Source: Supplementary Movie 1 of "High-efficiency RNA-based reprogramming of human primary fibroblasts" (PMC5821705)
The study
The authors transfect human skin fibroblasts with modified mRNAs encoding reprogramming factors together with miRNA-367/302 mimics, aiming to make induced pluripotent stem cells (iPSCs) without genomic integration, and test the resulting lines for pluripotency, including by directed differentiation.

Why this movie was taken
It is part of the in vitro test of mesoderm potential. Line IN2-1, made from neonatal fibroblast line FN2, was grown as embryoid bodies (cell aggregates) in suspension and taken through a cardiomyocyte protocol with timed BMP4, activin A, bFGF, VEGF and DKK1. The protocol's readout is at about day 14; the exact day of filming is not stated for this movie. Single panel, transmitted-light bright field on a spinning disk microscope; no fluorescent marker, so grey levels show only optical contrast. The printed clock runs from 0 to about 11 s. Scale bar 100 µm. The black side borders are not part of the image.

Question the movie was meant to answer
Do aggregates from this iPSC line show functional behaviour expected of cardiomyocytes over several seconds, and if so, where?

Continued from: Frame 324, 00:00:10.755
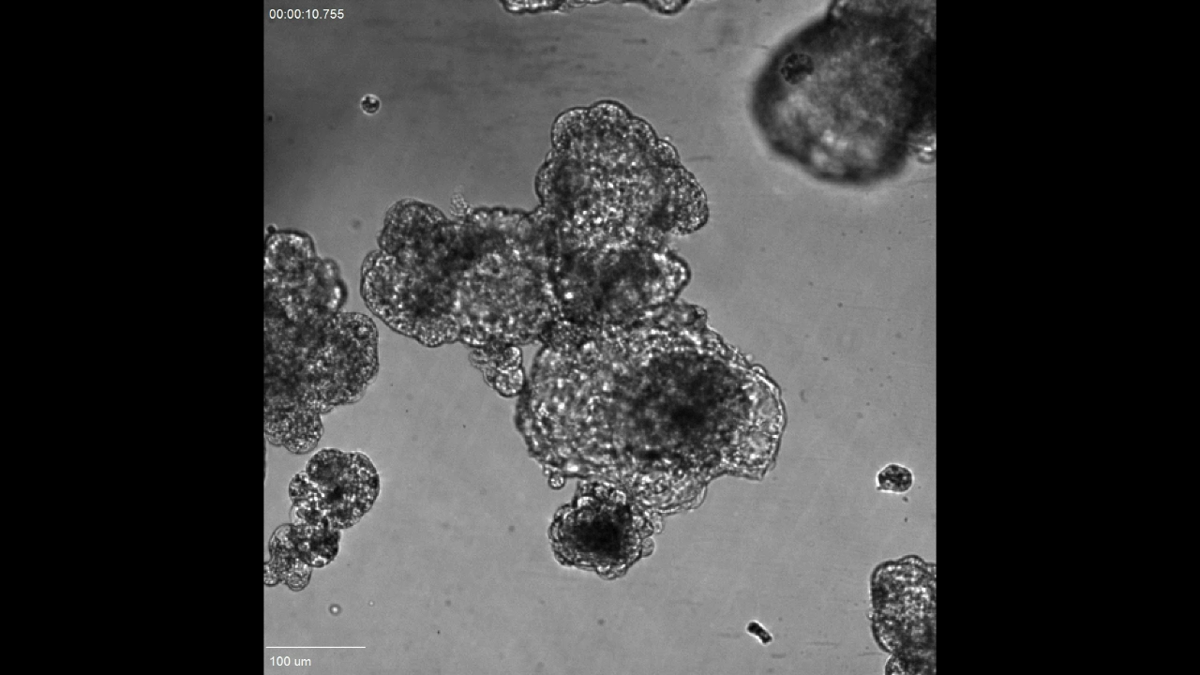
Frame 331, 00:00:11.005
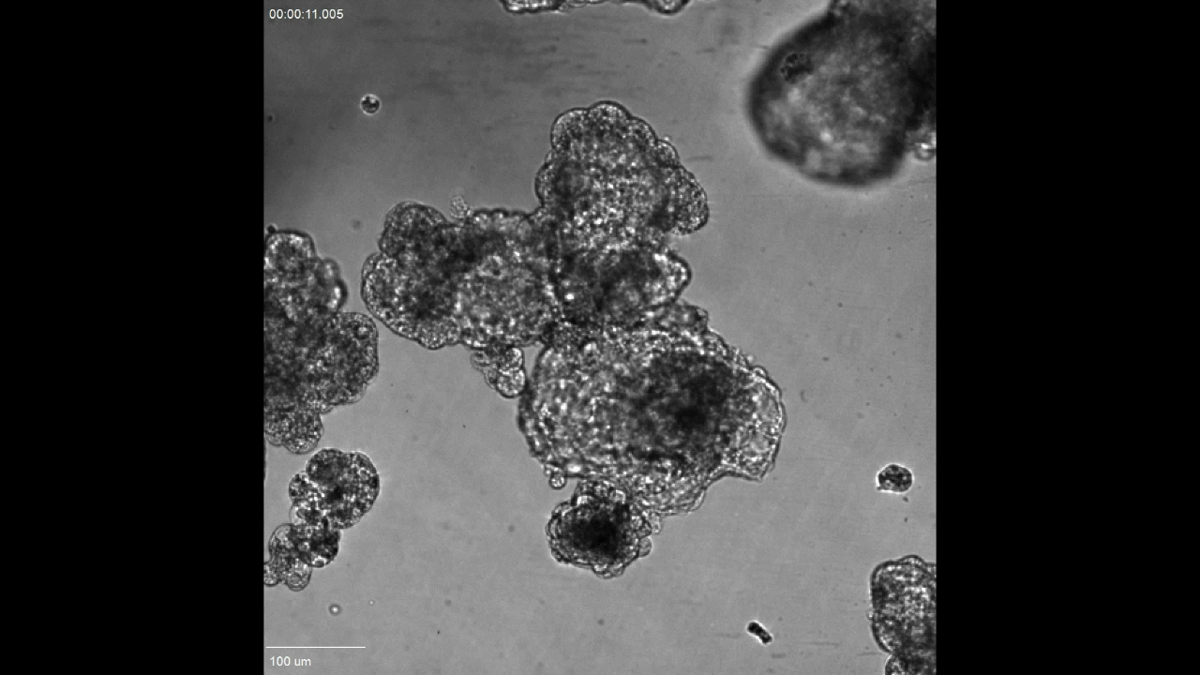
The out-of-focus aggregate fires a fourth time, close to the predicted 11 s, so three intervals of about 3.25 s now support a steady pacemaker of its own. From rest at 10.75 s, its margin facing the central aggregate advances roughly 4 µm. Bright interior patches shift the same way by unequal amounts and change shape, and the dark clump smears, which fits active shortening that deforms the tissue.

In the same quarter second, the central aggregate's coupled patch recoils from its sixth beat, recovering about four fifths of its displacement. The largest lobe's dark interior moves about 2 µm toward its far margin, which swings back too, the side lobe's cell clump follows by a similar amount, and the attached body turns the opposite way, confirming that 10.75 s was a turning point. The scalloped lobe settles by about 1 µm and loose cells stay still.

Two aggregates thus beat locally, rhythmically and independently, behaviour expected of cardiomyocytes, although their identity, and how much of each aggregate is contractile, need markers or calcium imaging.

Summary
Embryoid bodies from this iPSC line contain patches of cells that excite themselves and contract in rhythm. Probably, as in other cardiac cultures, pacemaker cells depolarise, gap junctions spread the impulse, calcium drives sarcomere shortening, and calcium removal lets the strained tissue recoil.

The central aggregate twitched at about 0.5, 2.5, 4.5, 6.5, 8.5 and 10.5 s, near 30 beats per minute. Displacement peaked at about 3 µm a quarter second after each beat was first seen. It was about four fifths recovered a quarter second later and essentially gone after another. Within the largest lobe, tissue beside and below the dark interior shrank by roughly 4-5% in area at each peak while the translucent far margin stretched by about 4%. The side, middle and scalloped lobes turned together by about 0.6°, and the dark attached body by about 2.4°, without measurable change in size.

The out-of-focus aggregate was seen advancing at about 1.25, 4.5, 7.75 and 11.0 s, near 18 beats per minute, with the first traces of movement already at 1.0 and 4.25 s in its first two beats. In the three full cycles its facing margin reached about 7 µm and returned within about a second; the last recoil was not filmed. Other aggregates and loose cells did not move with the beats, which argues against flow or stage movement.

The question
Yes for function, so the movie answers the question partly. Two aggregates contract rhythmically and locally over 11 s, as expected of cardiomyocytes. Embryoid bodies from another human iPSC line beat at about 0.24 Hz, or 14 per minute (PMC4710702), so these rates are plausible. In the central aggregate, shortening centres on one part of the largest lobe and the attached bodies are probably carried, shown by smeared outlines at 2.504 and 8.504 s against sharp ones at 0 and 5.255 s. In the out-of-focus aggregate, the facing margin is advanced at 11.005 s compared with 6.505 s. Other visible aggregates show no beating. Bright field cannot confirm cardiomyocyte identity, fully separate active from dragged tissue, or give the contractile fraction, and one field cannot give efficiency.

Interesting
First, the two aggregates keep different rhythms, about 2.0 and 3.25 s, coinciding only at 4.5 s. Separate pacemakers are very likely; why their rates differ is a guess: maturity, pacemaker content or load. Longer calcium imaging, HCN block with ivabradine, and letting the aggregates fuse would test this.

Second, the scalloped lobe is fused to moving tissue yet only rides along, by about 1 µm in every beat, rotating with the side and middle lobes as one rigid piece. These lobes may be non-cardiac, or cardiac but uncoupled. The lack of shortening in projection is clear, its cause unknown. Calcium or voltage imaging followed by troponin T and connexin 43 staining would separate these, and pacing the isolated lobes would show whether they can contract.

Third, the out-of-focus aggregate relaxes more slowly: half a second after each advance was first seen, 40-75% of its displacement remained, against about 20% in the central aggregate. This could reflect slower calcium removal or a larger, more viscous load. I am fairly sure of the difference but not of the curve's shape, given defocus and quarter-second sampling. Faster, in-focus imaging of calcium and movement together, with and without blebbistatin, would help.

